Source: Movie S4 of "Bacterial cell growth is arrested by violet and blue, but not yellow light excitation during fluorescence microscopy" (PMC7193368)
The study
The authors test how the excitation light used in routine fluorescence microscopy (violet, blue for CFP, green for YFP) affects living bacteria, comparing light-exposed cells with cells imaged by white light only.

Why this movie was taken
It is the 514 nm (YFP) laser condition for Bacillus subtilis. Strain KS188 carries a tetO array near the chromosomal replication origin and expresses a Tet repressor-YFP fusion that labels it. Cells lie on an agarose pad containing growth medium. Every 10 s they received a 100 ms exposure to the 514 nm laser (12 mW in the image plane), followed two seconds later by a bright field image. Only the bright field images are shown, in a single grey panel, so the YFP signal is not visible. There is no printed clock or scale bar; the file has 72 frames, and the total real duration is not stated in the caption.

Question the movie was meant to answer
What happens to the growth and appearance of B. subtilis cells during repeated 514 nm excitation?

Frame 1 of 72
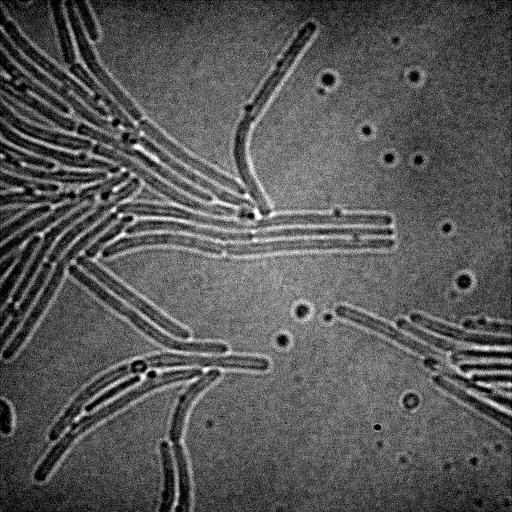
These are two-dimensional microcolonies of *Bacillus subtilis*, a Gram-positive rod, growing on nutrient agarose. Each rod is a turgor-pressurised cytoplasm inside a membrane and a thick peptidoglycan wall. In growing cells, new wall is inserted along the cylinder, so the rod lengthens at nearly constant width, then FtsZ directs a septum across the middle. Sisters often stay joined after division, and as chains elongate against neighbours they buckle and slide into parallel bundles. That history probably explains the curved files packed in the large colony and the straight bundle of rods projecting from its edge.

The experiment asks whether this growth survives a 514 nm pulse every 10 s. Light could harm cells if pigments, or the TetR-YFP bound near the origin, absorb it and generate reactive oxygen; local heating is another possibility. The label itself is invisible here, since contrast comes from refraction at the cell boundaries.

At this point the cells look intact: smooth, even-width rods with continuous outlines and fairly uniform dark interiors, and no obvious widespread lysis or collapse. The packed colonies imply earlier growth, but one frame cannot show whether cells are elongating now. It is a near-baseline, as the first pulse may already have come two seconds before.

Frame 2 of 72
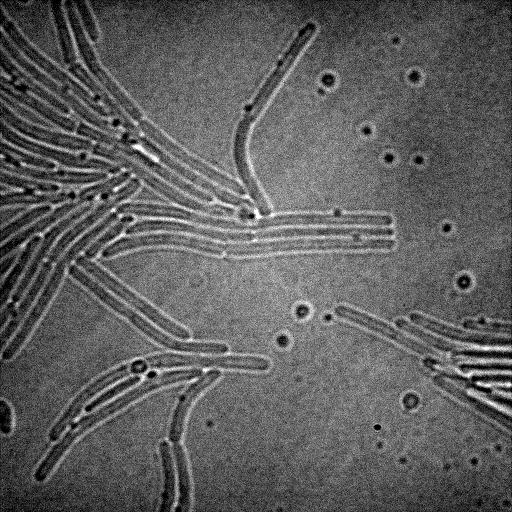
The rods hold their shape and position over this step, with no visible lengthening, new division or lysis. The free ends of the straight bundle and of the isolated curved chain stay where they were. If consecutive frames are one 10 s cycle apart, this says little about light damage: a healthy *B. subtilis* cell doubling every 20 to 30 minutes would lengthen by only about half a percent, too little to see here.

The cell interiors look paler across both colonies, which could suggest cytoplasm becoming less dense through leakage or water uptake. However, non-cellular particles on the pad also change their ring pattern, so a small focus shift is the likelier cause. Outlines remain continuous and widths even, as expected if walls and turgor are intact. Any effect of the pulses on wall synthesis or metabolism would have to build up over more exposures to become visible.

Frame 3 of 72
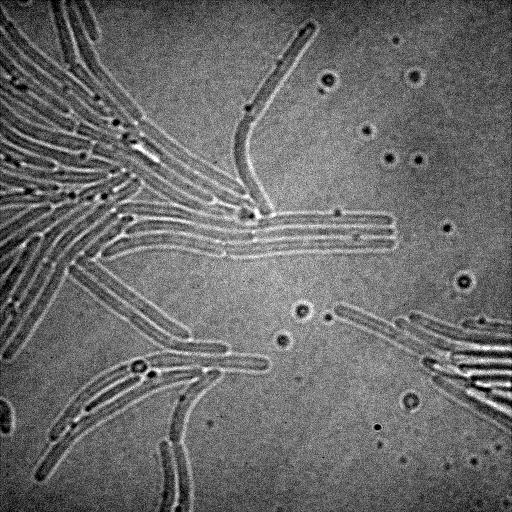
The small colony shows the first hint of expansion, so wall synthesis is probably still running there. Its leading rod, the poles behind it and the short rod wedged above the lowest file all edge outward by about a twentieth of a cell width, in the same direction, while particles on the pad stay put. A shared shift of this kind fits cells elongating deeper in the files and pushing their neighbours, and not drift of the stage.

The large colony's bundle, two-rod strand and arched chains move too little to be measured. At one 10 s cycle per frame that is expected even of growing cells, so it says nothing about inhibition.

These shifts barely exceed the measurement uncertainty, so they need confirmation. Rod width looks unchanged and outlines remain continuous, with no visible new septum or lysis. Cell interiors pale further, but the cores of the pad particles pale with them, so the focus is still settling and the change gives no support to leakage.

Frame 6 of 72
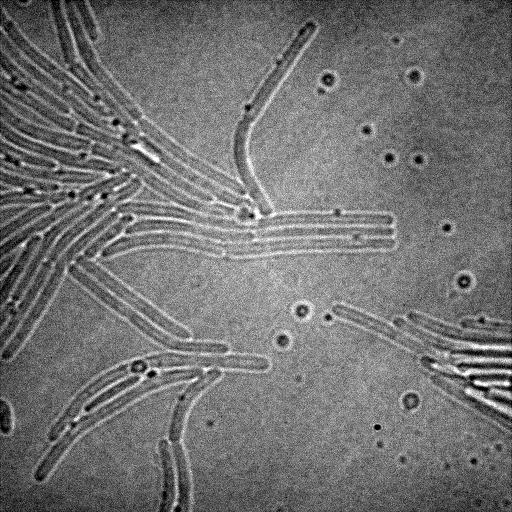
The small colony's edge is probably being pushed outward by cells lengthening in files behind it, which fits wall synthesis continuing there despite the pulses. Its leading rod and the neighbouring free poles advance together by a fraction of a cell width, in the same direction across successive frames, while particles on the pad stay put. Because the rods shift by similar amounts, the displacement says more about expansion deeper in the colony, partly out of view, than about any one rod's growth.

The large colony gives weaker evidence, but in the same direction. The free pole beside the joint of the lower chain moves inward from the edge of view by about a tenth of a cell width, the arched chain's inner tip by slightly less, and the outermost file of the bundle by about half as much. The two-rod strand barely moves. Movement in several directions at once is what elongation would give. Outlines remain continuous, with no clear new septum or lysis. The leading rod looks slightly paler, but changing focus could explain that.

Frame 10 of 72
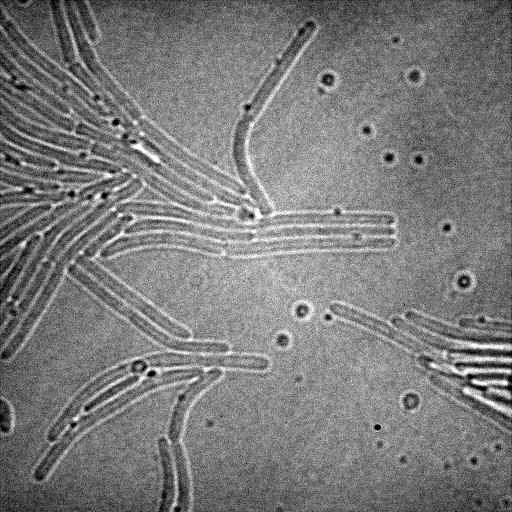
The small colony keeps expanding, and this is still the clearest sign that cells remain active under the pulses. Its leading rod and the free poles beside and below it have advanced by about a fifth of a cell width, in the same direction as before, while particles on the pad stay still. The shared advance fits files of cells elongating out of view and pushing the edge forward. The gaps between the poles change little, so the visible rods are mostly being carried along.

The large colony is growing too, less conspicuously. The lower chain's free pole is pushed up by almost as much as the small colony's edge, the bundle's outermost tip by about a tenth of a cell width, and the two ends of the isolated chain move slightly apart. Because these cells move in different directions past fixed particles, slow elongation is the likeliest cause. The difference between the colonies may simply reflect how many growing cells stand behind each free end, and does not by itself indicate light damage. Outlines remain intact, with no lysis or clear new septum.

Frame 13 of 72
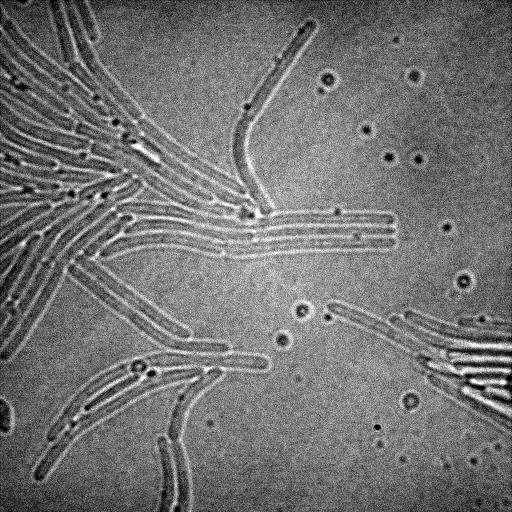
The small colony is still expanding, so 514 nm pulses have not stopped the cells driving it. Its leading rod has drawn alongside the particle near its tip, and the free poles behind and below it advance by a similar fraction of a cell width while the particles stay in place. If frames are 10 s apart, a healthy file only a few cells long could add this much length, so the motion does not require anything beyond ordinary wall extension.

The arched chains beside the two-rod strand are contributing as well: the inner tip has crept outward by about a fifth of a cell width since the start, opposite to the strand's tip, as elongation would predict. The free tip of the straight bundle's lowest file hardly moves, but the base of that file slips back toward the colony, so its growth is taken up at the hidden end. I see no clear new septum, narrowing or lysis, which suggests the envelopes remain intact.

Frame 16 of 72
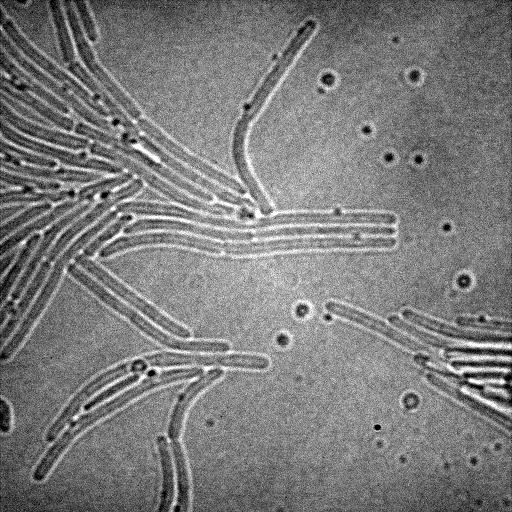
The small colony is still expanding, so about fifteen pulse cycles have not stopped the cells behind its edge from elongating. Its leading rod, the free poles beside it and the pole of the lowest file all advance again by a small fraction of a cell width, in the same direction as before, while particles on the pad stay put. A short pole wedged between the files also moves outward and is more clearly outlined, as if being squeezed forward by growth behind it, though focus may sharpen it.

The large colony grows more quietly. The bundle's outermost tip gains almost a tenth of a cell width, the arched chain's inner tip and the lower chain's poles slightly less, and the isolated chain's ends continue to separate, while the strand scarcely moves. Each step is tiny, but each repeats the direction of the steps before it, as slow wall extension would. Cell interiors look slightly darker again together with the particles, which argues that the earlier paling was focus rather than leakage. I see no clear new septum or lysis.

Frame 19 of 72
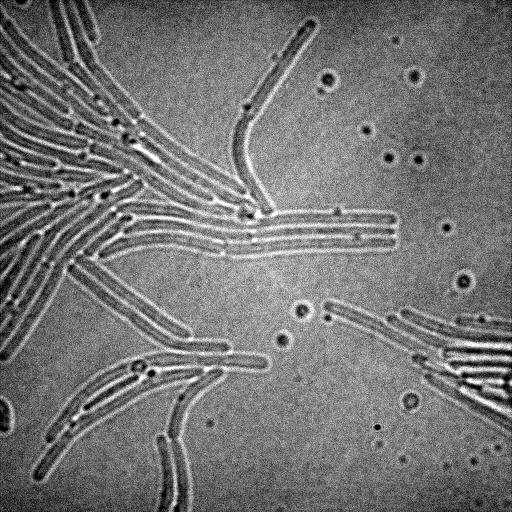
The small colony is still creeping outward, but only slightly within so short a step. Its leading rod, the two free poles beside it and the pole of the lowest file all shift by a small fraction of a cell width in their earlier direction, past particles that stay put. The similar steps again fit rods carried forward by elongation deeper in the files, so roughly 18 pulse cycles have not abolished growth there.

The large colony's growth adds up to something measurable over these three minutes. Since the start, the bundle's outermost tip and the arched chain's inner tip have each advanced by more than a third of a cell width, the lower chain's free pole by half, and the isolated chain, visible end to end, has lengthened by nearly 2%. At a 20 to 30 minute doubling time it would have gained 7 to 11%, so these cells grow steadily but well below the rate seen in rich, warm medium. The growth rate on this pad without light is not known from this field, so light cannot be named as the cause. Cell outlines and widths remain intact, with no clear septum or lysis.

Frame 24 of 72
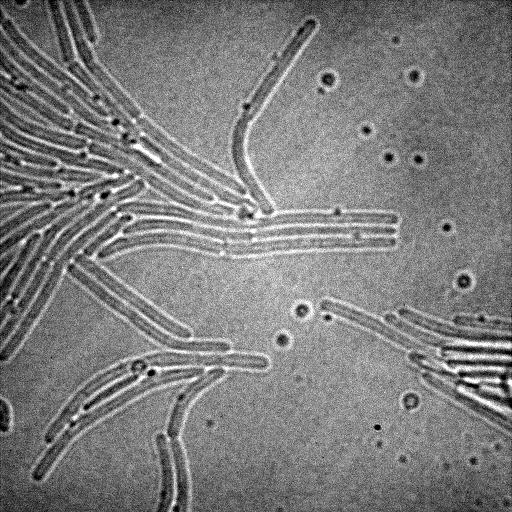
The small colony keeps expanding, and its cells now slide past one another, which supports growth within the files rather than drift of the whole colony. The leading rod and the short rod wedged above the lowest file push their poles out by a little over a quarter of a cell width, about one and a half times as far as the other free poles, while particles on the pad stay in place. Elongation behind or within these rods probably drives them along the grooves between their neighbours. The advance is gradual, as expected if turgor is stretching a wall that is still being built, rather than a sudden snap or burst.

The large colony grows too: the bundle's outermost tip and the lower chain's pole each move by about a tenth of a cell width, the base of the bundle's lowest file slips inward by nearly as much, and the isolated chain's ends separate further, for a total gain of about 2%. If frames are 10 s apart, rapid growth would have given more than 10% by now, so elongation is real but slow. Outlines remain intact, without clear new septa or lysis.

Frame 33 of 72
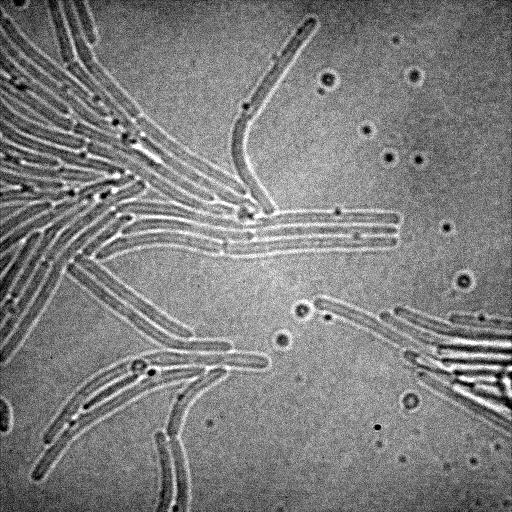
The cells of both colonies are growing. The small colony's edge advances by nearly half a cell width, in gradual steps past stationary particles, with the leading rod and the short wedged rod slightly ahead of the other poles, so files are still slipping against each other. Deeper internal junctions travel with the free poles, which suggests that much of the push comes from wall extension farther back in the files.

In the large colony, the tips of the straight bundle, isolated chain and two-rod strand all edge outward, and the arched cells' opposite ends move apart. These shifts point in different directions, as expected from elongation and not from stage drift. Deep in that colony, where files converge, one rod turns sharply darker with a bright flank although the bundle's contrast does not change; it is probably being tilted or lifted by its neighbours, as compressed rods are in growing *E. coli* microcolonies [PMC4208374]. The isolated chain has now gained about 3%, less than rapid growth would give, though that rate alone cannot show light inhibition. Outlines stay continuous, with no clear new septum or lysis.

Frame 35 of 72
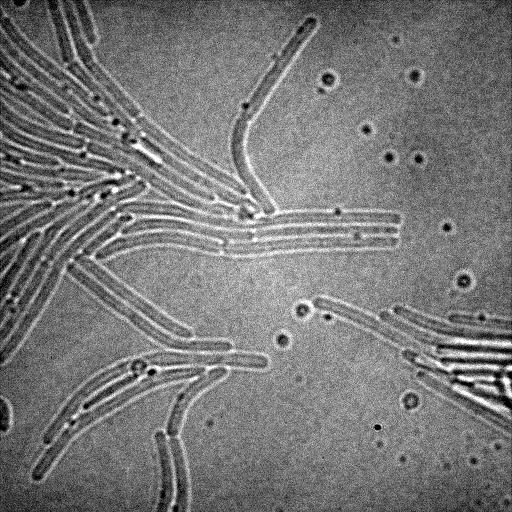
The small colony's cells keep pushing its edge outward, so about 35 pulse cycles have not stopped the elongation that probably drives it. The leading rod, the two poles behind it, the short wedged rod and the lowest file's pole all advance by a twentieth to a tenth of a cell width past stationary particles, in the same direction in both steps. The pace is similar to that over the previous interval, with no sign of an abrupt arrest. Because the spacing between these poles barely changes, most of the new length is probably still being added deeper in the files, partly out of view.

The large colony changes little over so short a time: the straight bundle's outermost tip creeps outward by as much as some of the small colony's poles, while the two-rod strand and isolated chain move too little to judge, which fits the slow growth seen before. Rods keep their width and continuous outlines, with no lysis or clear new septum, so their envelopes appear to be holding turgor.

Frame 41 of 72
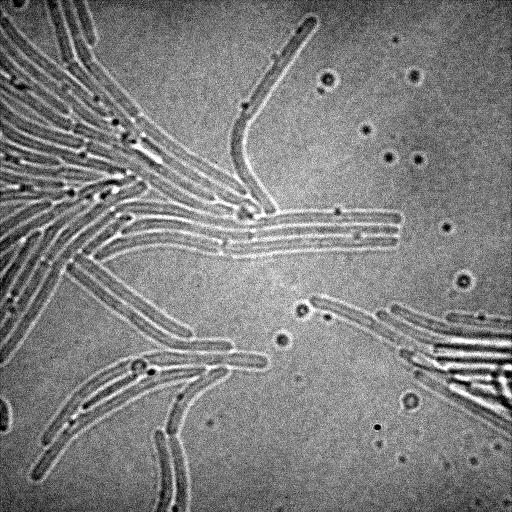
The small colony's cells keep pushing its edge outward at about the earlier pace, so some 40 pulse cycles have brought no sudden arrest. The poles behind the leading rod and the junctions deeper in the files advance by about a quarter of a cell width past stationary particles, and the leading rod by a third, bringing its tip up against the larger ringed particle ahead. Because most of these rods move together, they are largely being carried. The cells doing the pushing may lie beyond the frame, where their light dose is unknown, so this motion alone is weaker evidence for light tolerance than it first appears.

The large colony's cells, fully in view, supply the better evidence. The arched chain's inner tip, the lower chain's upper pole and the isolated chain's lower end each move by about a tenth of a cell width, in different directions, and the bundle's outermost tip by nearly as much. In *B. subtilis*, wall insertion needs a steady precursor supply and an energised membrane, so these growing cells probably retain both. The dark, bright-flanked rod at the centre of that colony stands out further, as if still being squeezed out of the plane. Outlines and widths remain even, without clear septa or lysis.

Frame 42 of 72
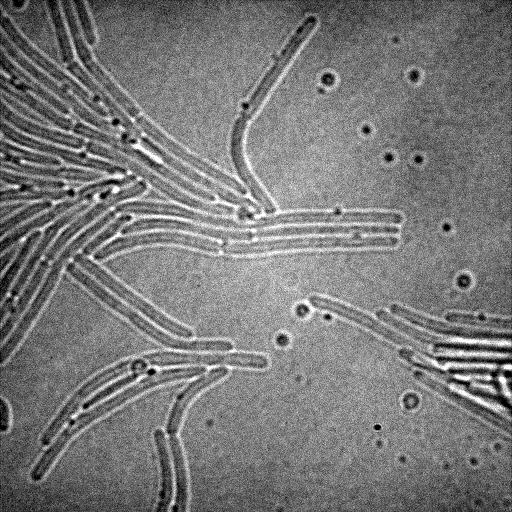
Neither colony visibly changes its growth over this single step. The small colony's free poles and the junctions behind them move outward by no more than the measurement error, and the large colony's bundle, two-rod strand and arched chains keep their positions and contacts. If the step is 10 s, this is expected even of healthy cells, which would add only about half a percent of their length. It therefore cannot be read as an arrest, nor does it add evidence for continued growth.

The rods look slightly darker and crisper inside, but the pad particles sharpen with them, so a small focus shift explains this better than denser cytoplasm. The joints where the two-rod strand meets the large colony stay closed and rod widths stay even, with no new septum, plasmolysis or lysis visible. The envelopes are probably still holding turgor, though bright field alone cannot show whether metabolism is impaired.

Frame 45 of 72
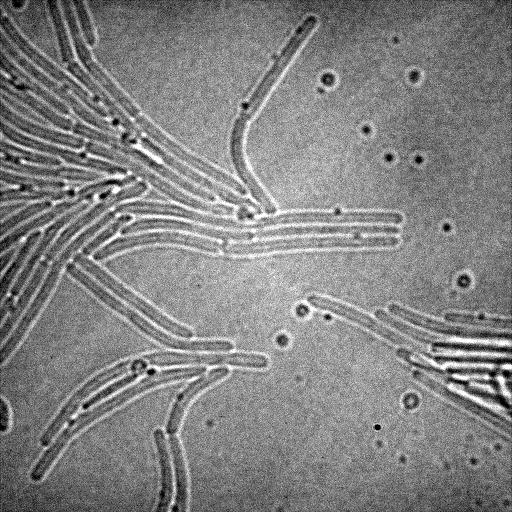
The small colony's cells are still moving outward after about 45 pulse cycles, so the stillness of the last step was not an arrest. The two poles behind the leading rod, the lowest file's pole and the deeper junctions shift by about a tenth of a cell width past fixed particles. The leading rod and the short wedged rod move slightly farther, perhaps a fifth, in small steps. This means files are again slipping along their grooves, which drift of the whole colony would not produce; elongation pushing from behind is the likelier cause.

Behind these poles, the packed files show much harsher contrast than the edge rods. Their cells may be tilted or stacked out of the focal plane, a common way for crowded rods to relieve growth pressure, so some elongation could be hidden there.

The large colony's bundle and strand shift by less than a twentieth of a cell width, but the isolated chain's ends still separate and the lower chain's upper pole slides a little farther along the arched cells, as expected of slow growth over so short an interval. I see no lysis, shrinkage or clear new septum.

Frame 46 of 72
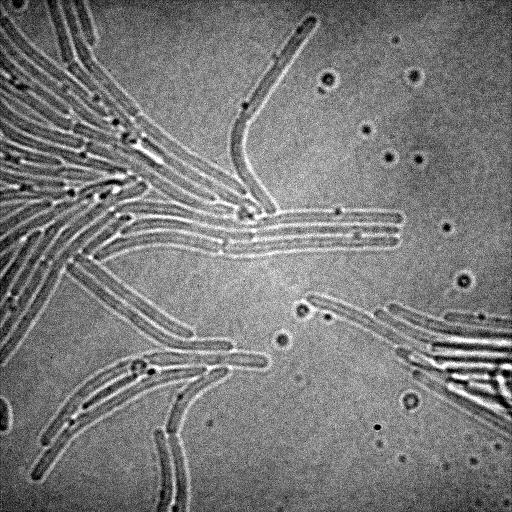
The small colony's cells change very little over this single step, and the large colony's not measurably. The leading rod's free pole and the two poles behind it may edge forward by up to a tenth of a cell width past the fixed particles, while the wedged rod, the deeper junctions and the lowest file's pole shift less, close to measurement error. The wedged rod's faster slide is therefore not repeated here. Because the leading rod does not move alone, this step gives no reason to think that it lengthens while its neighbours rest.

If the step is 10 s, near-stillness is expected even from healthy rods and says nothing about inhibition by the light. Rod widths and outlines stay even, with no lysis, shrinkage or clear new septum, so the walls are apparently still containing turgor after about 46 pulse cycles.

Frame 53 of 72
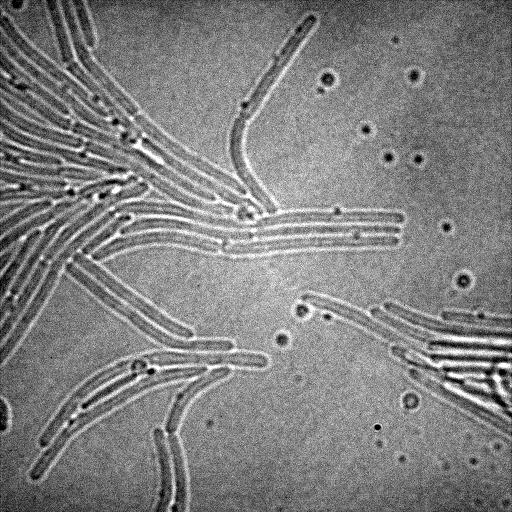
The small colony's cells are still pushing its edge outward after about 53 pulse cycles, at much the same pace as before. The free poles and the deeper junctions move together by about a quarter of a cell width past stationary particles. The short wedged rod gains about a third and the leading rod about two fifths, so these two are pushed along their neighbours by elongation behind or within them. Relative sliding of this kind argues against simple drift of the whole colony. The leading rod's tip has met the larger particle and now slides along its flank, and the rod begins to curve over it: the pushing cells can bend a pole around an obstacle without stalling.

The large colony is also lengthening. The bundle's tips advance by a tenth to a sixth of a cell width, the lower chain's upper pole and the arched chain's inner tip by similar amounts, and the isolated chain's ends move farther apart, while the strand gains least. Net growth there is slow, but without unexposed cells in the field this cannot be assigned to the light. Outlines and widths remain even, with no lysis or clear new septum.

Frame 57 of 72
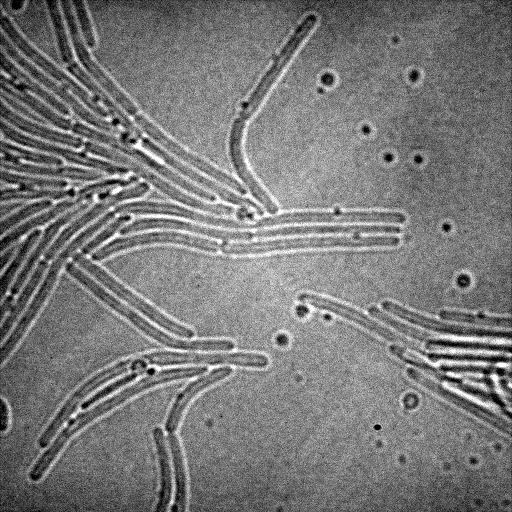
The small colony's cells are still pushing its edge outward after about 57 pulse cycles, so any accumulating light damage has not halted the expansion. The leading rod, the poles behind it, the lowest file's pole and the deeper junctions advance by roughly a fifth of a cell width past fixed particles, in small steps and without obvious slowing. The wedged rod now keeps pace with its neighbours, so its extra sliding is intermittent, probably as contacts between files shift.

This persistence would fit limited photochemistry at 514 nm: flavins, common sources of light-driven reactive oxygen, absorb mainly blue light and little here, though YFP and porphyrins can still absorb. The movie itself cannot test that.

In the large colony, the isolated chain's two ends move apart by about a tenth of a cell width in total, the lower chain's upper pole and the bundle's outermost tip each by about the same, so cells that are fully in view and under the same pulses are still elongating slowly. Interiors darken slightly along with the particles, so focus is the likelier cause. I see no lysis or clear new septum.

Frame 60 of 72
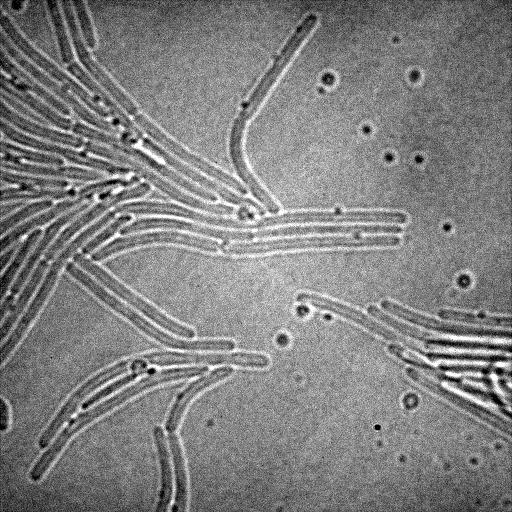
The small colony's cells are still edging outward after about 60 pulse cycles, so elongation has probably not been arrested there. The leading rod and most of the free poles behind it advance by roughly a tenth of a cell width. The short wedged rod may gain slightly more, again consistent with files slipping past one another under growth pressure.

The large colony's growth is barely visible over this short interval. Part of the shift of the bundle and strand is drift, since nearby pad particles move the same way. Relative to those particles, the base of the bundle's lowest file slips inward and its tips outward, and the isolated chain's lower end and the arched chain's inner tip creep on, each by less than a tenth of a cell width, so slow elongation is the likely reading.

If every cycle is shown, the cells have received only about six seconds of laser light in total, with nearly ten seconds between pulses in which antioxidant enzymes could act. That might help explain the intact envelopes: widths stay even, with no lysis or clear new septum.

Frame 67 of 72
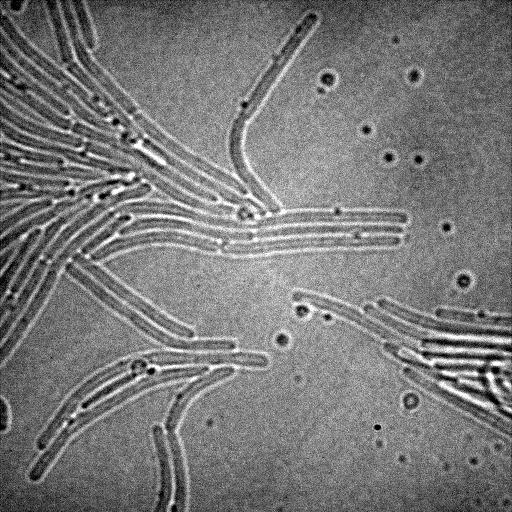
The small colony's cells are still expanding their files after about 67 pulse cycles, with no slowing toward the end. The leading rod, the free poles behind it and the deeper junctions advance together by about a third of a cell width past fixed particles, at or slightly above the earlier pace. The wedged rod keeps step, so the contacts between files probably held this time. A cumulative block to wall synthesis or energy supply should have slowed this push, unless the cells driving it lie outside the illuminated area.

The large colony's cells argue against that escape, because they elongate in full view. The isolated chain's ends separate by almost a sixth of a cell width, the bundle's outermost tip moves out by a tenth, and the lower chain's upper pole and the arched chain's inner tip by about a seventh, again without slowing. The base and joint of the bundle's lowest file now hold still while its free tip moves slightly outward. Interiors look darker, but changing focus could explain that. Outlines and widths remain even, without lysis or a clear new septum.

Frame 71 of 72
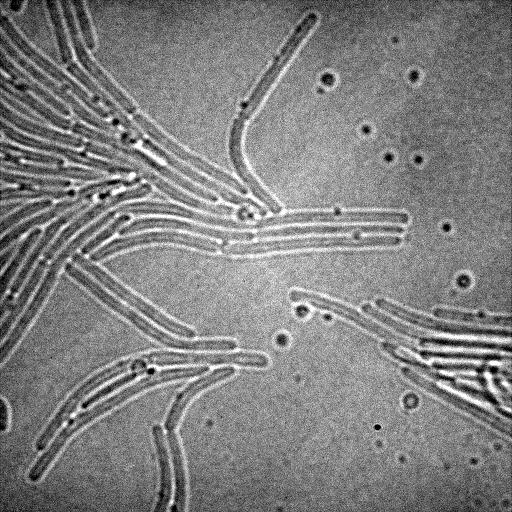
The small colony's cells are still pushing its edge outward after about 71 pulse cycles. The leading rod advances by about a quarter of a cell width past the particle beneath its tip, and the poles and deeper junctions behind it by slightly less. The steps are gradual, with no sign of late arrest, so elongation continues somewhere in those files.

In the large colony, the isolated chain's lower end and the arched chain's inner tip each advance by about a tenth of a cell width and the bundle's outermost tip by slightly less, while the strand moves least. Over nearly 12 minutes the isolated chain has gained about 7%, where a 20 to 30 minute doubling time would give 30 to 50%. That slowness is not evidence of photodamage: in the study's own movie of cells given white light only, filmed at the same stated interval, chains lengthen by only about 2 to 6% in the same time. Growth on these pads is probably slow anyway, perhaps because of temperature or nutrients. Outlines stay intact, with no lysis or clear new septum.

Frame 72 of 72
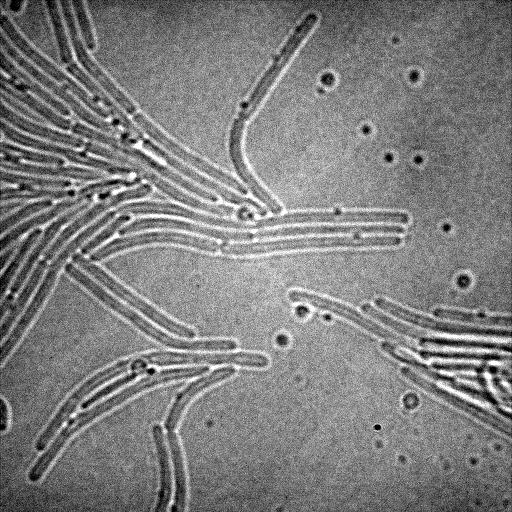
The small colony's cells are at most still creeping outward as the movie ends. The leading rod's pole moves about a twentieth of a cell width past its particle, near measurement error, and the poles behind it shift as little. The large colony's bundle, two-rod strand and arched chains hold position. A single 10 s step cannot show an arrest.

Over the whole movie, the small colony's leading rod gained about four cell widths and its other poles two and a half to three and a half. The leading file is about fifteen widths long in view; growing at the isolated chain's 7% it would add only about one width, so most of the push must come from cells out of view. The bundle's tips gained between half and one and a half widths, and the leading rod moved at the same speed in the second half as in the first.

The envelopes have stayed even and intact, with no clear division or lysis. The likeliest reading is that the cells kept growing at a slow, steady rate set by the pad rather than by the pulses, since the study's white-light cells grow no faster. A mild effect could still be hidden by differences between fields.

